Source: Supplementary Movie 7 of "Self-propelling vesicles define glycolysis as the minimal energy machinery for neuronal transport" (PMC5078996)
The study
The authors purify vesicles from mouse brain, and film vesicles in cultured neurons and in a cell-free assay, to test what part glycolytic enzymes play in transport along microtubules.

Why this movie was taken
It belongs to the tests of glycolysis in axonal transport. Embryonic (E17) rat cortical neurons were electroporated with BDNF-mCherry, which marks BDNF-carrying vesicles, and grown in microfluidic chambers. Axons were filmed in the distal part of the microchannels, which only axons reach, by spinning-disk confocal at 37 °C. Three panels, left to right: control siRNA (Si-CTRL), siRNA against the glycolytic enzyme GAPDH (Si-GAPDH), and GAPDH siRNA plus phosphoenolpyruvate (Si-GAPDH+PEP). PEP is the substrate of pyruvate kinase, a later, ATP-producing step of glycolysis. Signal appears dark on a pale background. One image every 0.2 s for about 30 s; clock in seconds at the bottom. Scale bar 5 µm. Which end of the panels faces the cell bodies is not stated.

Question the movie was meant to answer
How do BDNF-mCherry vesicles move in axons under each of the three conditions, and do the conditions differ?

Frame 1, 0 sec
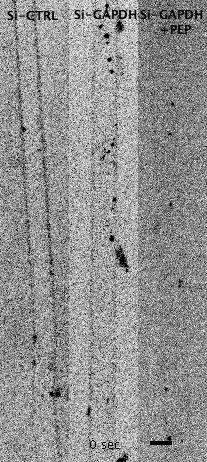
These distal axons carry BDNF vesicles, secretory cargo packaged in the cell body and hauled along microtubules by kinesin toward the axon tip and by dynein back toward the soma. Both motors burn ATP with every step, and the question is whether glycolysis supplies it. GAPDH acts midway in the pathway, upstream of both ATP-producing steps of its second half, so its loss should starve motors that depend on glycolytic ATP. PEP enters below that block, letting pyruvate kinase make ATP without GAPDH.

BDNF-mCherry reports where vesicles are, but a single frame cannot say which are moving. The straight parallel lines, 4–5 µm apart and clearest in the control, are probably the walls of the microchannel rather than axon shafts, so the axons must be inferred from the row of vesicles between or along them. The control holds a few discrete vesicles and one larger cluster by a wall. The GAPDH-depleted panel holds more puncta, several closely grouped; its largest elongated accumulations lie on or outside the channel wall, so they are poor candidates for stalled axonal cargo. The PEP-treated panel shows a sparse row of small vesicles. Vesicles are present this far out in all three conditions, so cargo reached the distal axon at some point, perhaps before GAPDH was depleted. The coming seconds must show whether it still moves.

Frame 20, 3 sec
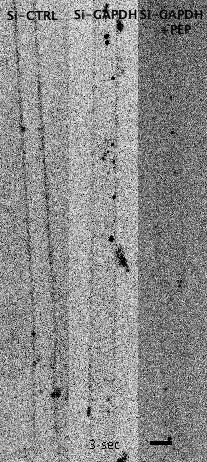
GAPDH depletion has not silenced the motors: in the depleted axons one BDNF vesicle travels nearly 4 µm, at little more than 1 µm/s, and stops close to another punctum. Its neighbour pauses, then moves the opposite way by more than 1 µm. If the two share an axon, where microtubules normally all point the same way, kinesin and dynein are both working. Residual GAPDH or mitochondrial ATP could sustain this. Most of the mid-axon cluster stays put, though the cause is open.

Control motors go faster. One vesicle leaves a parked neighbour and runs about 8 µm in 2.4 s, near 3.3 µm/s, before it fades, while another, after a pause, advances about 5 µm the opposite way. The parked one shifts about 1 µm and stays.

With PEP, a faint vesicle makes the longest run, some 18 µm near 4.7 µm/s. Another covers about 7 µm the opposite way at close to 2 µm/s, and a third moves about 1 µm, reverses and passes its starting point, suggesting a switch between motors. Depleted cargo already looks slowest, but so few vesicles over so short a time cannot rank the conditions.

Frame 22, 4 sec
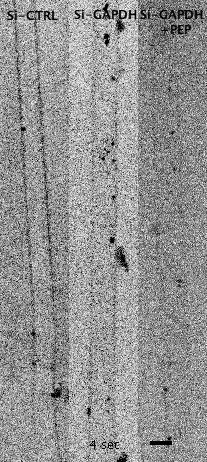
Most BDNF vesicles hold position in all three conditions, but only about 0.4 s passes here, since one image is taken every 0.2 s. A motor running at 1 µm/s would carry its cargo just 0.4 µm in that time, so this stillness cannot separate an ordinary pause from a lack of ATP. The parked control vesicle stays put, showing that cargo rests even with GAPDH intact. Immobility in the depleted axons therefore becomes telling only if it lasts much longer.

In the GAPDH-depleted axons, the mid-axon cluster and the vesicles on either side of it remain in place. Two neighbouring vesicles blur into one elongated signal, which is probably a shift smaller than the microscope can resolve rather than fusion.

With PEP, motors are clearly engaged even in so short a time. One vesicle advances nearly 2 µm, and the faint fast runner of the preceding seconds adds a similar distance the opposite way; both correspond to 4–5 µm/s. Two images alone would not make the first a secure run, but that pace has already been sustained by another vesicle in this axon. The brightest vesicle stays put.

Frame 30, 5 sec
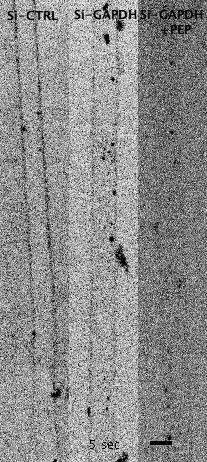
Motor-driven transport persists in the GAPDH-depleted axons: one BDNF vesicle beyond the mid-axon cluster creeps about 1 µm toward it in roughly 1.5 s. Its gradual advance looks like one motor team pulling steadily, so some ATP still reaches these motors. The cluster itself does not travel.

With PEP, the vesicle that had just jumped keeps going and covers about 6 µm more, near 4 µm/s, advancing in order from image to image, so the jump was the start of a real run. A second follows the same direction for about 1.6 µm, near 1 µm/s, while a brighter neighbour stays paused. Sustained runs would fit ATP made by pyruvate kinase, but they do not demonstrate rescue.

In the control, a vesicle becomes traceable beside the right-hand wall and runs about 4 µm in the last second, near 4 µm/s. Another creeps 1–2 µm the opposite way, and the vesicle at the left-hand wall stays parked. Fast, slow and resting cargo therefore coexist with GAPDH intact.

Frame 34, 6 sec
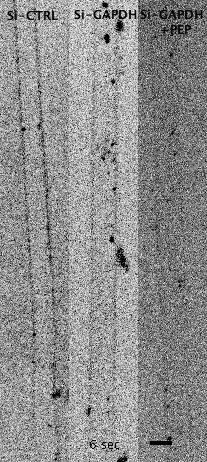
A control motor team extends its run without a break: the BDNF vesicle beside the right-hand wall covers about 3 µm in roughly 0.8 s, advancing in every image. Such steady progress points to continuous stepping along a microtubule. At nearly 4 µm/s it far exceeds the 0.73 µm/s mean reported for BDNF-GFP in cortical axons [PMC1180452], but that is an average over many vesicles, and PEP-treated cargo here reaches the same pace. The vesicle parked at the left-hand wall and the large cluster stay put.

In the GAPDH-depleted axons, the creeping vesicle continues toward the mid-axon cluster at about 1 µm/s, so its motors are still powered but slower than the control runner. A counterpart on the cluster's other side creeps about 0.5 µm toward it.

With PEP, two vesicles each advance about 2 µm, roughly 2.5 µm/s, one of them slowing at the end of its fast run, while a brighter one pauses. The faster cargo with control siRNA or PEP would fit reduced ATP supply and rescue, but it rests on few vesicles.

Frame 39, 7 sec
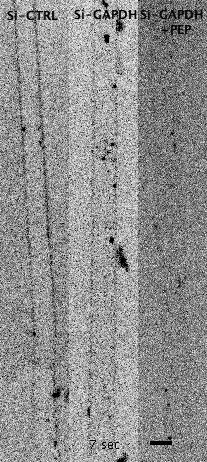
Motors working in opposite directions are both powered in the GAPDH-depleted axons. Two BDNF vesicles, apparently on the same path on either side of the mid-axon cluster, creep toward each other by about 1 µm each during this second. With the uniform microtubule polarity known for axons, that implies kinesin drives one and dynein the other, so the slow pace is not confined to one motor type. The cluster stays fixed.

In the control, the vesicle beside the right-hand wall travels about 4 µm more, advancing in every image, so near 4 µm/s is sustained rather than a tracking slip. Beyond the large cluster a second vesicle moves about 2 µm the opposite way, showing that both motor directions are active there too.

With PEP, one vesicle advances steadily by about 2 µm, and a faint one behind it covers about 3 µm the same way, near 3 µm/s, while the brightest pauses. Both outpace the depleted cargo, which keeps the rescue reading open. The sample remains tiny, and expression or microtubule-track differences could contribute.

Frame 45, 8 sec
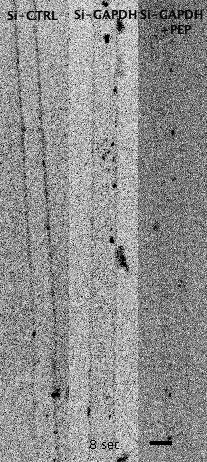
With PEP supplied, motors pull two BDNF vesicles about 2–3 µm each in roughly a second, in the same direction along the channel. Both close on neighbours that hardly move. The upper runner ends so close to its neighbour that the two signals merge, probably as cargo drawing level within a thin axon rather than fusing. Farther up, a third vesicle moves about 3 µm the opposite way, so both motor directions are engaged if they share this axon. A paused vesicle beside a running one suggests that motor engagement, regulation or tethering, and not just ATP supply, decides who moves. These runs support the rescue reading, though some of the vesicles are faint.

In the GAPDH-depleted axons, the counterpart creeps on toward the mid-axon cluster by about 1 µm, while the first creeper, on the cluster's other side, now pauses. Only one direction is therefore clearly active here. The cluster remains fixed.

In the control, the runner beside the right-hand wall advances about 5 µm, although the wall's own signal makes it hard to follow; the large cluster and the vesicle at the left-hand wall stay put.

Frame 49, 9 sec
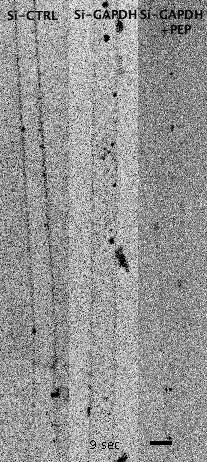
A control motor team keeps working without interruption, carrying a BDNF vesicle beside the right-hand wall about 3 µm in 0.8 s with similar steps in each image. This supports the earlier fast runs. The large cluster stays parked, and so does a punctum high on the left-hand wall, where no traffic has passed; the vesicle lower on that wall creeps about 0.5 µm.

With PEP, the bright parked vesicle shifts about 1 µm in the direction of the runner that has just drawn level with it, and the two still overlap. Its motors may have re-engaged, or the passing cargo may have pushed or dragged it. The vesicle ahead shifts about 1 µm in the opposite direction, suggesting that both kinesin and dynein act if they share an axon. Farther along, one of a close pair moves about 1.3 µm and draws level with its stationary partner, staying nearly 1 µm to the side, probably on a separate microtubule track or in a neighbouring axon.

In the GAPDH-depleted axons, the counterpart again creeps about 1 µm toward the fixed cluster and the first creeper barely moves. This interval's PEP speeds resemble that pace, so rescue remains undecided.

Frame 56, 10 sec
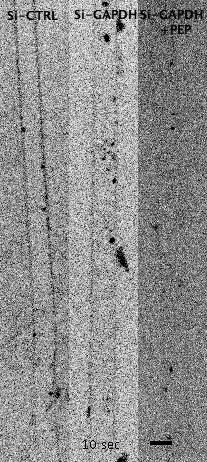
With PEP, a motor team now engages a paused vesicle. One member of the close pair sits still for about 0.4 s, then leaves its partner and travels roughly 4.5 µm in a second. Pausing there was therefore reversible, and this run is as fast as control transport. Farther along, two vesicles advance 2–3 µm the same way; one is the runner that had overlapped the bright parked vesicle, which it now leaves behind, so the two had met without fusing.

In the control, beside the right-hand wall, two vesicles approach each other: one moves about 4.5 µm at a steady 3 µm/s, the other about 3.5 µm. A third, the long-distance runner, covers about 5 µm and closes on the second. Given uniform microtubule polarity, kinesin and dynein are probably both working at speed along this one path.

In the GAPDH-depleted axons, the two vesicles flanking the fixed cluster both creep toward it by about 1 µm, so the paused creeper has resumed, but slowly. This contrast strengthens the case for PEP rescue, which I left undecided last time. It fits low ATP limiting motors in both directions, though so few vesicles cannot exclude cargo or track differences.

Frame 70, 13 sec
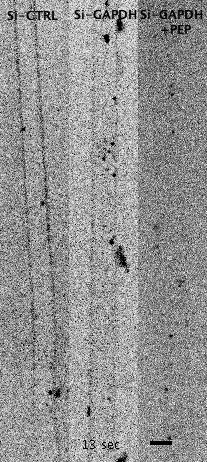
With PEP supplied, motors sustain a long run: one BDNF vesicle covers about 7.5 µm, peaking near 4 µm/s, then slows and stops, while the vesicle behind it stays parked. Such a run needs continuous ATP, and its stop within the same axon points to regulation, an obstacle or motor detachment rather than general energy failure. Farther along, two vesicles converge by 4–5 µm each, suggesting that kinesin and dynein both act if they share an axon.

In the GAPDH-depleted axons, the creeper advances only about 1.3 µm toward the fixed cluster, near 0.5 µm/s, and its counterpart stops again. The cluster still does not travel, so its stillness now outlasts a brief pause, although most of it lies to one side of the path the mobile vesicles take.

The control vesicle long parked at the left-hand wall creeps at about 1 µm/s, then reaches roughly 2 µm/s. Slow movement is therefore not unique to GAPDH loss, which tempers the contrast I drew last time. Beside the right-hand wall, one of the approaching pair covers about 4.5 µm, slowing, while the other pauses after a short advance; they are still a few micrometres apart. The fast runner passes the paused vesicle and goes on.

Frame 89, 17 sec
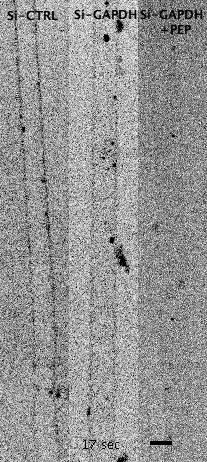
Control motors carry oncoming cargo past each other. Beside the right-hand wall, two BDNF vesicles meet, overlap and part, one gaining about 6 µm overall in a fast phase and a slower one, the other about 5 µm the opposite way. Crossing explains this better than fusion. The vesicle that had been parked at the left-hand wall now crosses obliquely to the right-hand wall and travels nearly 10 µm, while another passes the opposite way along the same link. The moving cargo therefore follows a winding axon that leans on one wall and then the other, not two separate straight axons.

In the GAPDH-depleted axons, the creeper approaching the fixed cluster advances about 2.3 µm, still near 0.6 µm/s, without a burst. Lower in the channel, however, a faint vesicle probably runs about 3 µm at 2.5 µm/s before it is lost. Persistent slowness fits limited ATP, but drag or fewer engaged motors could produce it too.

With PEP, the parked vesicle starts again, travels nearly 4 µm with a fast phase near 2.5 µm/s, and pauses. Farther along, one vesicle advances steadily near 1.2 µm/s and another runs about 9 µm the same way, which favours PEP rescue.

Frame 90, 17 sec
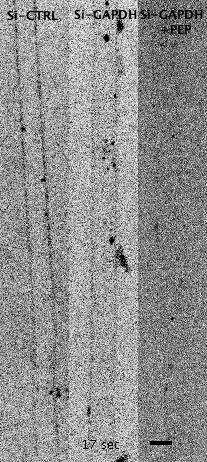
Most BDNF vesicles hold position in all three conditions, but these are consecutive images, only 0.2 s apart. Even a motor running at the control's 3 µm/s would move cargo only about 0.6 µm in that time, so this stillness says little about ATP.

With PEP, the vesicle that finished its fast run remains parked, as do the bright one and the steady creeper farther along. The faint vesicle beyond them may shift by about half a micrometre, in keeping with its recent run, but one step that close to the noise is too little to call transport.

In the GAPDH-depleted axons, the two vesicles flanking the mid-axon cluster shift by less than 0.5 µm. The control's clear vesicles and large cluster also rest. A fifth of a second cannot tell a pause from slow stepping, so this moment neither supports nor weakens PEP rescue; longer runs must decide that.

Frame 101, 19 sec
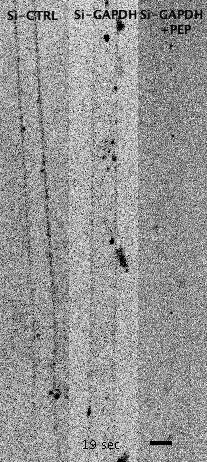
Both motor directions stay powered in the control axon. Beside the right-hand wall, one BDNF vesicle travels about 4.5 µm, with a fast early phase near 3 µm/s and then a slowdown, and the vesicle it had crossed creeps about 2 µm the opposite way. The vesicle that came over from the left-hand wall climbs about 5 µm farther, while the one it met on the oblique link runs about 8 µm down to the left-hand wall and stops. A faint vesicle low on that side advances about 3 µm; the large cluster stays parked.

In the GAPDH-depleted axons, the two vesicles flanking the mid-axon cluster now creep the same way, by 1.4 and 1.8 µm, at 0.6–0.8 µm/s. The creeper closes on the cluster as its counterpart leaves it. The counterpart once approached, so its cargo has switched direction and motor switching survives GAPDH loss; what these two still lack is a fast phase.

With PEP, one parked vesicle shifts about 1.4 µm in under half a second and stops again. Near the channel's upper end a faint vesicle begins to move the opposite way. These short moves fit available ATP but add little to the case for rescue.

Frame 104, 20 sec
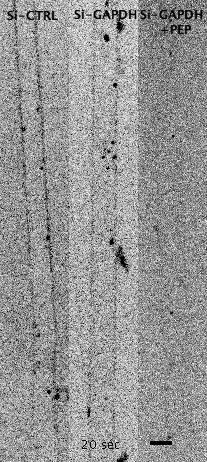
Motors in the control and PEP-treated axons each make a fast, even run in about 0.6 s. In the control, beside the right-hand wall, a BDNF vesicle now traceable in the upper part of the axon advances at roughly 3 µm/s toward another that creeps about 0.5 µm the opposite way. A third creeps under 1 µm, while the large cluster stays parked.

With PEP, a faint vesicle near the upper end of the channel covers about 1.8 µm, close to 3 µm/s, advancing by similar amounts in each image. That regularity makes it a credible motor run despite the weak signal and modestly supports rescue. The other clear vesicles rest.

In the GAPDH-depleted axons, the counterpart, leaving the mid-axon cluster, keeps its direction and advances about 0.7 µm, near 1.1 µm/s. That is slightly quicker than before but only about a third of the pace of the other two runs. The creeper, now just short of the cluster and still distinct from its puncta, hardly moves.

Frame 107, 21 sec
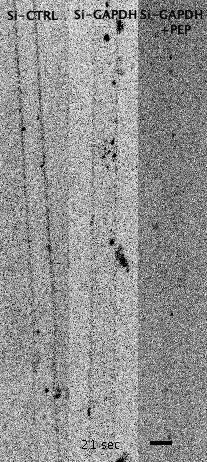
Motors in the control axon now drive two fast BDNF vesicles the same way at once beside the right-hand wall. The upper one keeps its roughly 3 µm/s run, covering another 2 µm in about 0.6 s. The third, which had only been creeping, speeds up to about 3 µm/s, so its slow phase was not the limit of its motors. Between them, one vesicle still creeps about 0.5 µm the opposite way. Fast and slow cargo sharing one stretch of axon suggests that motor number, regulation or drag sets part of the pace, although glycolysis on the vesicle itself has been proposed as a fuel source [PMC10823734], so supply could also differ between vesicles.

In the GAPDH-depleted axons, the vesicle leaving the mid-axon cluster advances only about 0.5 µm, near 0.8 µm/s, so its slight quickening did not last. The creeper gains a similar distance toward the cluster.

With PEP, the faint vesicle near the upper end shifts about 0.9 µm, now nearer 1.5 µm/s, while the clearer vesicles rest. This interval therefore supports the control–depletion contrast but adds nothing for rescue.

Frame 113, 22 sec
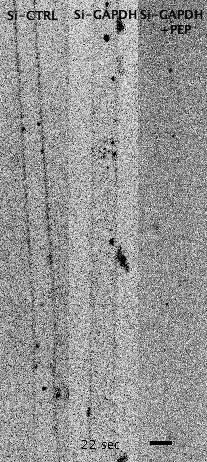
With PEP, motors in the GAPDH-depleted axons now work at near-control speed in both directions. The faint vesicle near the upper end of the channel covers almost 3 µm at a steady 2.5 µm/s, so its slowing in the last interval was temporary. A vesicle parked farther along then departs the opposite way, covers about 2.3 µm near 3 µm/s and stops. If they share an axon, kinesin and dynein are both well powered, which strengthens the case for rescue; two other vesicles rest.

In the control, beside the right-hand wall, the backward creeper accelerates to over 3 µm/s as the vesicle approaching it makes a short run and pauses. Another slows to about 2 µm/s. The vesicle resting where the axon meets the left-hand wall also accelerates, covering about 3.5 µm, so creeping and pausing here are phases of regulated transport.

With GAPDH depleted and no PEP, the vesicle leaving the cluster advances about 1.1 µm, near 1 µm/s, without such a burst, and the creeper barely moves. Limited ATP fits this, but it is two vesicles.

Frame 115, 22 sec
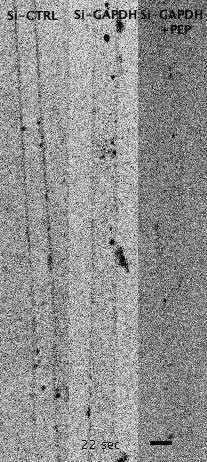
Control motors stay engaged in opposite directions within about 0.4 s. Beside the right-hand wall, the BDNF vesicle that had just accelerated from a creep holds its pace, covering about 1.4 µm (near 3.5 µm/s) toward the paused vesicle ahead. Where the axon runs along the left-hand wall, another vesicle advances just over 1 µm the other way, toward a slow neighbour that is edging out of the large cluster. Such even steps show that these fast phases last longer than a single image.

With PEP, two vesicles in different parts of the channel move toward each other: the upper by about 1.2 µm, near 3 µm/s, and the lower by just under 1 µm, near 2 µm/s, while two others rest. If they share an axon, kinesin and dynein are again both working, which modestly supports rescue.

In the GAPDH-depleted axons, the two vesicles flanking the cluster each advance only 0.2–0.4 µm, at 1 µm/s or less. The slow pace persists, but it rests mainly on these two mobile vesicles.

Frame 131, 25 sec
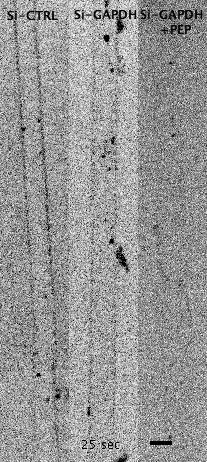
Opposing motor teams carry BDNF vesicles past each other along the winding control axon. At its left-hand wall, one vesicle runs about 9 µm in 2.4 s, near 4 µm/s, past another that leaves the large cluster, advances about 3.5 µm the opposite way and parks. Beside the right-hand wall, one pauses, then covers over 6 µm, becoming faint, past an oncoming one. Both pairs merge briefly and separate, and crossing explains their continued directions better than rebounding. This supports my earlier crossing interpretation and suggests separate microtubule tracks or room to pass.

With PEP, the upper faint vesicle advances almost 10 µm, near 3 µm/s. The lower one moves the opposite way in short runs totalling about 5 µm, with pauses between. The brightest rests. Repeated bidirectional movement fits rescue.

In the GAPDH-depleted axons, the creeper makes a brief dash of about 2 µm at 1.6 µm/s into the cluster and becomes hard to separate from its brightest punctum. Its counterpart rests, creeps about 1.5 µm away and stalls, and a faint vesicle lower in the channel probably creeps about 3 µm. Low ATP fits, though obstruction could also hold cargo at the cluster.

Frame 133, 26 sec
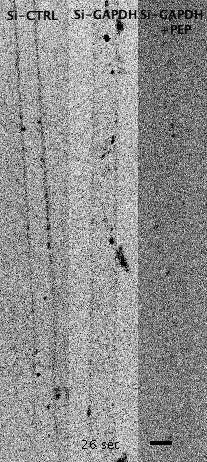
Control motors keep a fast run going over about 0.4 s. Beside the large cluster, a small BDNF vesicle advances roughly 1.6 µm in two even steps, near 4 µm/s, while the cluster stays put. Higher up beside the right-hand wall, a faint vesicle covers about 1.3 µm the same way, as another shifts about 1 µm in the opposite direction. The vesicle parked near the cluster rests, so running and paused cargo again share one axon.

In the GAPDH-depleted axons, the counterpart that has been retreating from the mid-axon cluster shifts back about 0.5 µm. It is the same vesicle followed before, so this small wobble adds no independent cargo to the slow-transport case. The creeper stays at the cluster.

With PEP, two vesicles move fast at once. The upper one advances about 1.6 µm, near 4 µm/s, toward the bright parked vesicle. The lower one leaves its pause and covers a similar distance the opposite way, shifting to the side because the axon itself bends there. Two-image moves are brief, but both agree with the direction each had already taken, which modestly supports rescue.

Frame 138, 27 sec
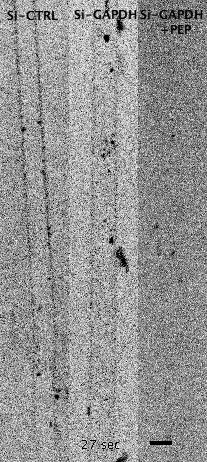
With PEP, a motor team carries the lower BDNF vesicle about 4.5 µm in one second past the bend in its axon, advancing by nearly equal steps. Its speed matches the control's fast runs, which strengthens the case for rescue. Near the upper end of the channel, the oncoming faint vesicle draws level with the parked one within about 0.4 s. The two then overlap, and by the end a faint signal lies just beyond the parked vesicle, which has not moved, so the runner is probably passing it.

In the control, the small vesicle beyond the large cluster extends its run by about 4 µm at an even 4 µm/s, so its motors stay engaged well beyond a brief burst. Another moves nearly 3 µm obliquely from the right-hand wall toward the left-hand one, along the same crossing stretch of axon that earlier vesicles used in both directions.

In the GAPDH-depleted axons, the vesicle that retreated from the mid-axon cluster shifts only about 0.5 µm, and a faint vesicle lower down probably creeps about 1 µm. Puncta in the cluster look more separated, but none makes a clear run. This fits limited ATP, although cargo trapping remains possible.

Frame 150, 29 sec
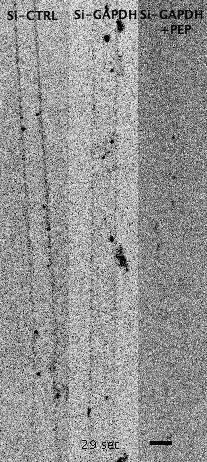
With PEP, motors make the clearest pair of opposing runs so far. The BDNF vesicle that had overlapped the parked one moves on beyond it and covers about 8.5 µm, while the lower runner extends its trip by about 11 µm toward it, at 3.5 and nearly 5 µm/s. The merged pair was therefore overlapping, not fused. A third creeps about 3 µm near the upper end. Kinesin and dynein both appear well supplied if these vesicles share an axon, strengthening the case for rescue, although all are dim.

In the control, one vesicle beside the right-hand wall runs almost 8 µm near 3 µm/s while another covers about 3 µm the opposite way. The vesicle crossing to the left-hand wall advances over 5 µm along it, slowing midway, and the runner beyond the cluster leaves the field.

In the GAPDH-depleted axons, the vesicle that retreated and the brighter cluster puncta stay put. Lower down, a faint vesicle advances about 3.5 µm near 1.4 µm/s and reaches a stationary punctum, so the motors there are still not silent. Scarce ATP fits the slowness, but trapped cargo remains possible.

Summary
Kinesin and dynein haul BDNF vesicles in opposite directions along axonal microtubules, spending ATP at each step. Control vesicles alternated between parking, creeping and fast runs along an axon that winds between the microchannel's walls: 8 µm at 0–2 s, about 4 µm/s at 5–10 s, opposing traffic at 13–17 s, and a 9 µm run past oncoming cargo at 22–25 s.

In the GAPDH-depleted axons, transport was slowed rather than abolished. Apart from early moves at little more than 1 µm/s, the clearest movement came from two vesicles flanking the mid-axon cluster. One crept about 10 µm in 22 s, then entered the cluster; the other approached until about 11 s, rested, and retreated from about 17 s. One faint vesicle probably ran at 2.5 µm/s for about a second (14–15 s). The large accumulations stayed fixed but lie on or outside the channel wall, so they say little about transport.

With PEP, some vesicles still rested, but fast runs appeared from the start (0–5 s) and again at 10, 13 and 20–22 s, with opposing runs at 3.5–5 µm/s at 26–29 s. PEP enters glycolysis below the GAPDH block, so pyruvate kinase probably restored ATP to the motors, although the movie reports vesicle position, not ATP.

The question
The movie answers this partly. The conditions differ: over one-second stretches, followable vesicles averaged about 2.0 µm/s while moving in the control, 0.9 µm/s with GAPDH depleted and 2.0 µm/s with PEP. Control and PEP-treated cargo made fast runs both ways; GAPDH-depleted cargo mostly rested or crept near 0.5–1 µm/s, also both ways. This fits transport limited by glycolytic ATP and rescued by PEP.

In this movie the PEP contrast is about as strong as the knockdown contrast, though several PEP runners are faint and some intervals showed only creeping. With one field each, few vesicles, no PEP-only control and no measure of knockdown or ATP, expression, swellings or damaged tracks could contribute to both.

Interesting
1. Oncoming control vesicles merge and then separate, still travelling their original ways (15, 24 s). They probably pass on separate microtubules, or on two axons lying side by side. I am fairly confident of crossing, less so of the tracks; two-colour cargo with super-resolved microtubules would test both.

2. With PEP, one bright vesicle stays nearly parked for the whole movie while others pass it in both directions (9–10 and 27 s). It shifts about 1 µm with the first passer, then settles back. Tethering or motor inactivation, rather than energy, probably holds it. The parking is clear, the cause a guess. Imaging actin, mitochondria and ER beside parked cargo, or removing tethers, would help.

3. One vesicle in the GAPDH-depleted axons reverses after a rest of about 7 s (11–17 s) yet stays slow both ways. Low ATP may slow stepping while leaving direction switching intact. The reversal is clear, its meaning uncertain. Many tracked vesicles with an ATP sensor, graded knockdown and siRNA-resistant GAPDH could separate speed, pausing and switching.

